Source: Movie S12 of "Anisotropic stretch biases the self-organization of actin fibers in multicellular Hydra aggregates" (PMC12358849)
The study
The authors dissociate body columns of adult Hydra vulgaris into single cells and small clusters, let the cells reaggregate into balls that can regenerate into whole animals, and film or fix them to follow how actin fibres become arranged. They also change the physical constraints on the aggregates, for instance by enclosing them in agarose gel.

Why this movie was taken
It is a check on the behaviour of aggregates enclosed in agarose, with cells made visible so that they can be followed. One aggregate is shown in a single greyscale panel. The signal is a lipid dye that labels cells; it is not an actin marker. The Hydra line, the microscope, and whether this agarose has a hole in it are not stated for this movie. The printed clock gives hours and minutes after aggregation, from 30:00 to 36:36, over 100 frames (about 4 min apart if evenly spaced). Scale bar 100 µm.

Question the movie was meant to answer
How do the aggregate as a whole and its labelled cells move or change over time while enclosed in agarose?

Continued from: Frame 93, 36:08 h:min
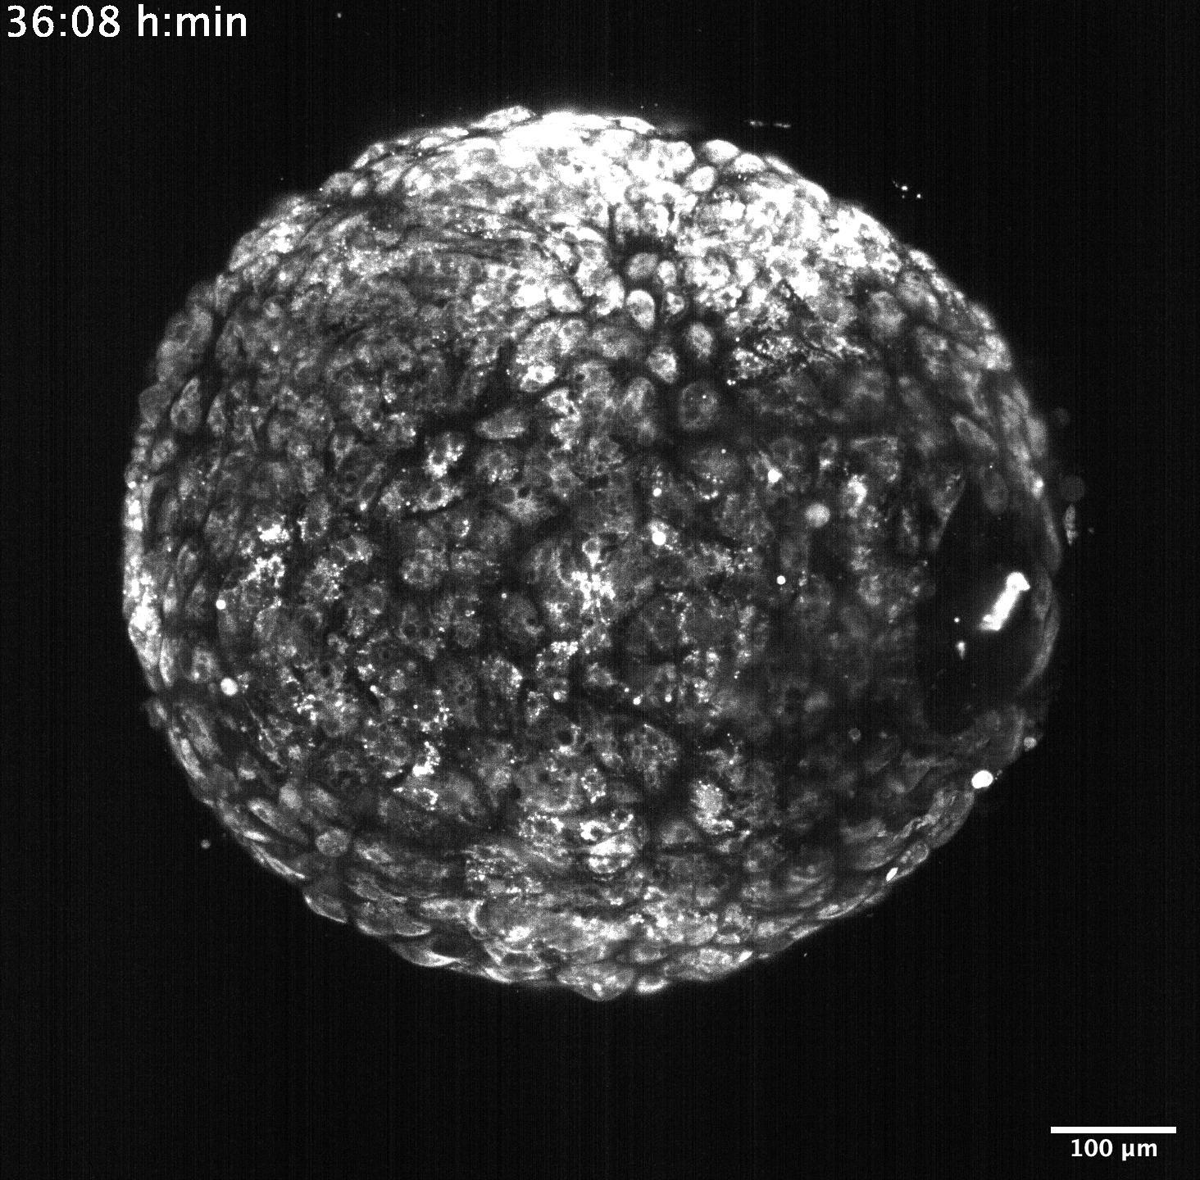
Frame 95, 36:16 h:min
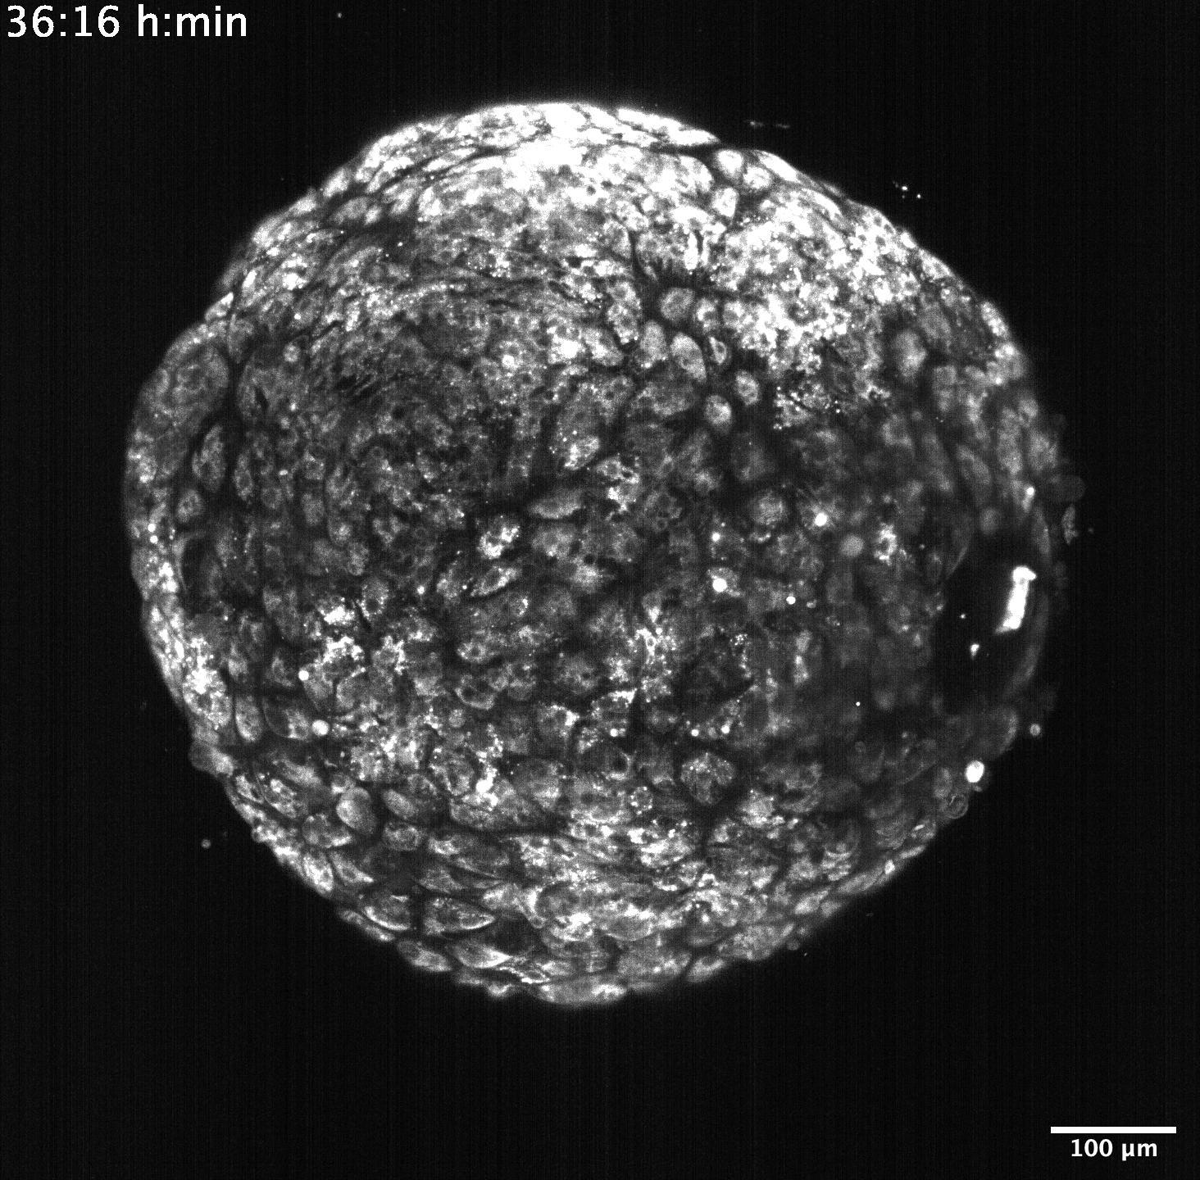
The aggregate has almost stopped deflating, and its sheet now moves toward the gap instead of away from it. Width barely changes and height grows by only about 1% while specks in the gel stay put. Central cells move about 60 to 70 µm, cells on the flank opposite the gap about 40 to 75 µm, and those nearest the gap only about 25 to 45 µm, and formerly hidden cells come into view at the far rim. Movement that is largest at the centre of the face and carries new cells over the rim fits a roll back, perhaps with some compression toward the gap. Muscle contraction acting on a sheet slackened by fluid loss probably drives it. The isolated cells beside the bright sector travel about 50 µm in the same order, first away from that sector and then toward the gap, so junctions hold while the ball turns inside its gel.

The gap shrinks to roughly 90 by 150 µm, mostly in the first 4 minutes. Its edges may be closing, but rolling could also carry part of it out of view. The persistent bright body swings about 35 µm toward the gap by 36:12 and is back by 36:16. It ends almost where it began, so it is loosely held rather than fixed, and it no longer follows the sheet closely.

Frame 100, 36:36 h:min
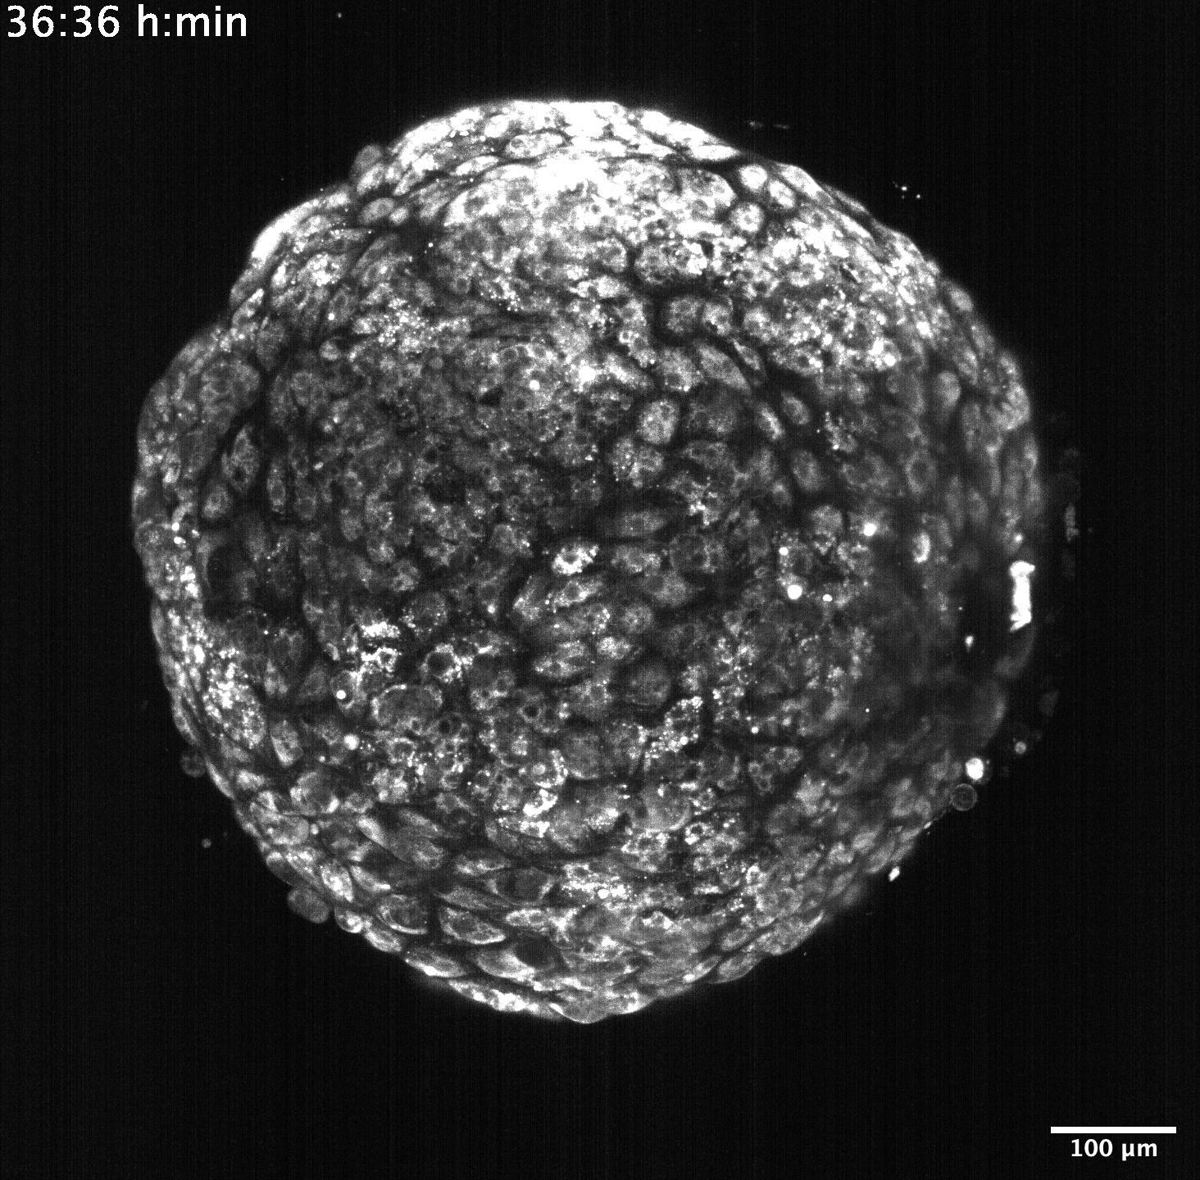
The opened aggregate keeps rolling inside its gel, and the turn is slowing. Central cells travel about 60 µm toward the gap, more than half of it in the first 4 minutes, while specks in the gel stay put. Width falls by about 2% and height grows by about 2%, so the ball becomes rounder rather than deflating further. Muscle contraction and elastic recoil of the slackened sheet probably drive this.

The isolated cells beside the bright sector keep roughly the same order, but those nearer the centre move more than those against the sector. Their row bends and some cells narrow, as expected if junctions transmit shear.

The gap narrows, its darkest area roughly halving, and its inner edge blurs, which fits closure, but rolling it out of view is at least as likely. The rod and persistent bright body stay almost fixed as tissue slides past, so they are probably loose debris or shed cells held by the gel. Rounded cells now protrude at several rim sites, perhaps being shed. The ball thus stayed nearly in place in its gel for hours, yet being enclosed did not prevent it from opening and rolling.

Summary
A Hydra aggregate is a cohesive ball of contractile epithelial cells. In other Hydra spheres, osmotic water uptake inflates a cavity until the sheet ruptures and releases fluid (PMC11925399).

Here the ball kept its cell arrangement for almost six hours. Its early displacement, about 60 µm in the first 90 minutes, was sample drift shared with gel specks and slowed steadily. From about 30:30 it swelled almost continuously, by about 1% of its diameter per hour at first and somewhat faster later, to about 7% wider at 35:44. Labelled cells spread apart by a similar fraction without changing order, while brief displacements such as that around 33:28, perhaps muscle twitches, recovered within minutes.

From about 35:40 a dark patch opened at a notched flank that had lagged behind the swelling. By 35:56 the patch was darker than any seam in the tissue and the diameter had fallen 1–2%; by 36:00 the diameter had fallen a further 6–7%. The gap looked about four times larger at 36:04, partly because the ball rolled it toward the viewer. Rupture with escape of cavity fluid is the likeliest cause, although no outflow was resolved. The facing tissue moved up to about 100 µm away from the gap, then rolled back toward it until 36:36, slowing and leaving debris behind. The final width was about 5–8% below the start and the height about 1% below.

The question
This movie answers partly. For almost six hours, the enclosed aggregate neither rotated persistently nor changed cell order appreciably: in the 30:00, 30:32 and 34:04 frames the isolated cells beside the bright sector remain recognisable in the same arrangement. It did swell, deform briefly and contain small mobile bodies, so enclosure did not freeze it. The frames from 35:56 to 36:36 show opening, deflation and tissue displacements of tens of micrometres, so the gel did not prevent motion once the ball shrank.

The event is not peculiar to this aggregate. In Movie S5 of the same study, an aggregate in 1% agarose swells for hours, then loses about 12–14% of its diameter within one 10-minute frame at about 38 h and again at about 46 h. Before the first loss, one patch stretches and darkens. That aggregate had been laser-punctured earlier.

With one aggregate, one view and no free control labelled in the same way, agarose cannot be shown to cause the early stillness. The dye says nothing about actin order.

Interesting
1. The flank that opened advanced only about 16 µm in the whole swelling phase, against about 40 µm on the opposite side, and darkened minutes before the collapse. It may have been a contracting or held site before it tore. Moderately sure of the association, less of the cause. In regenerating Hydra fragments, rupture holes form at foci of the actin fibre pattern (PMC11925399), so image actin, myosin and junctions there, with a fluorescent tracer in the cavity to detect leakage.

2. Dark spaces among the isolated cells beside the bright sector widened by 34:04 and narrowed by 36:00. Strain may concentrate in this softer patch, yet it did not tear. Fairly sure of the spacing change; unlabelled neighbours could fill the spaces. Label all membranes and measure strain while changing osmolarity.

3. The lipid dye became more granular between 30:00 and 34:04, as bright puncta accumulated while the tissue dimmed overall, and several round bodies appeared or vanished. Cells may be internalising membrane and clearing dying neighbours. Hydra's outer epithelium is known to take up fluid and membrane by macropinocytosis, which stretch inhibits (PMC10916863), so uptake might slow during inflation and recover after collapse. Low to moderate confidence, because dye redistribution or phototoxicity could look similar. Add lysosome and cell-death markers, and compare with lightly illuminated aggregates.

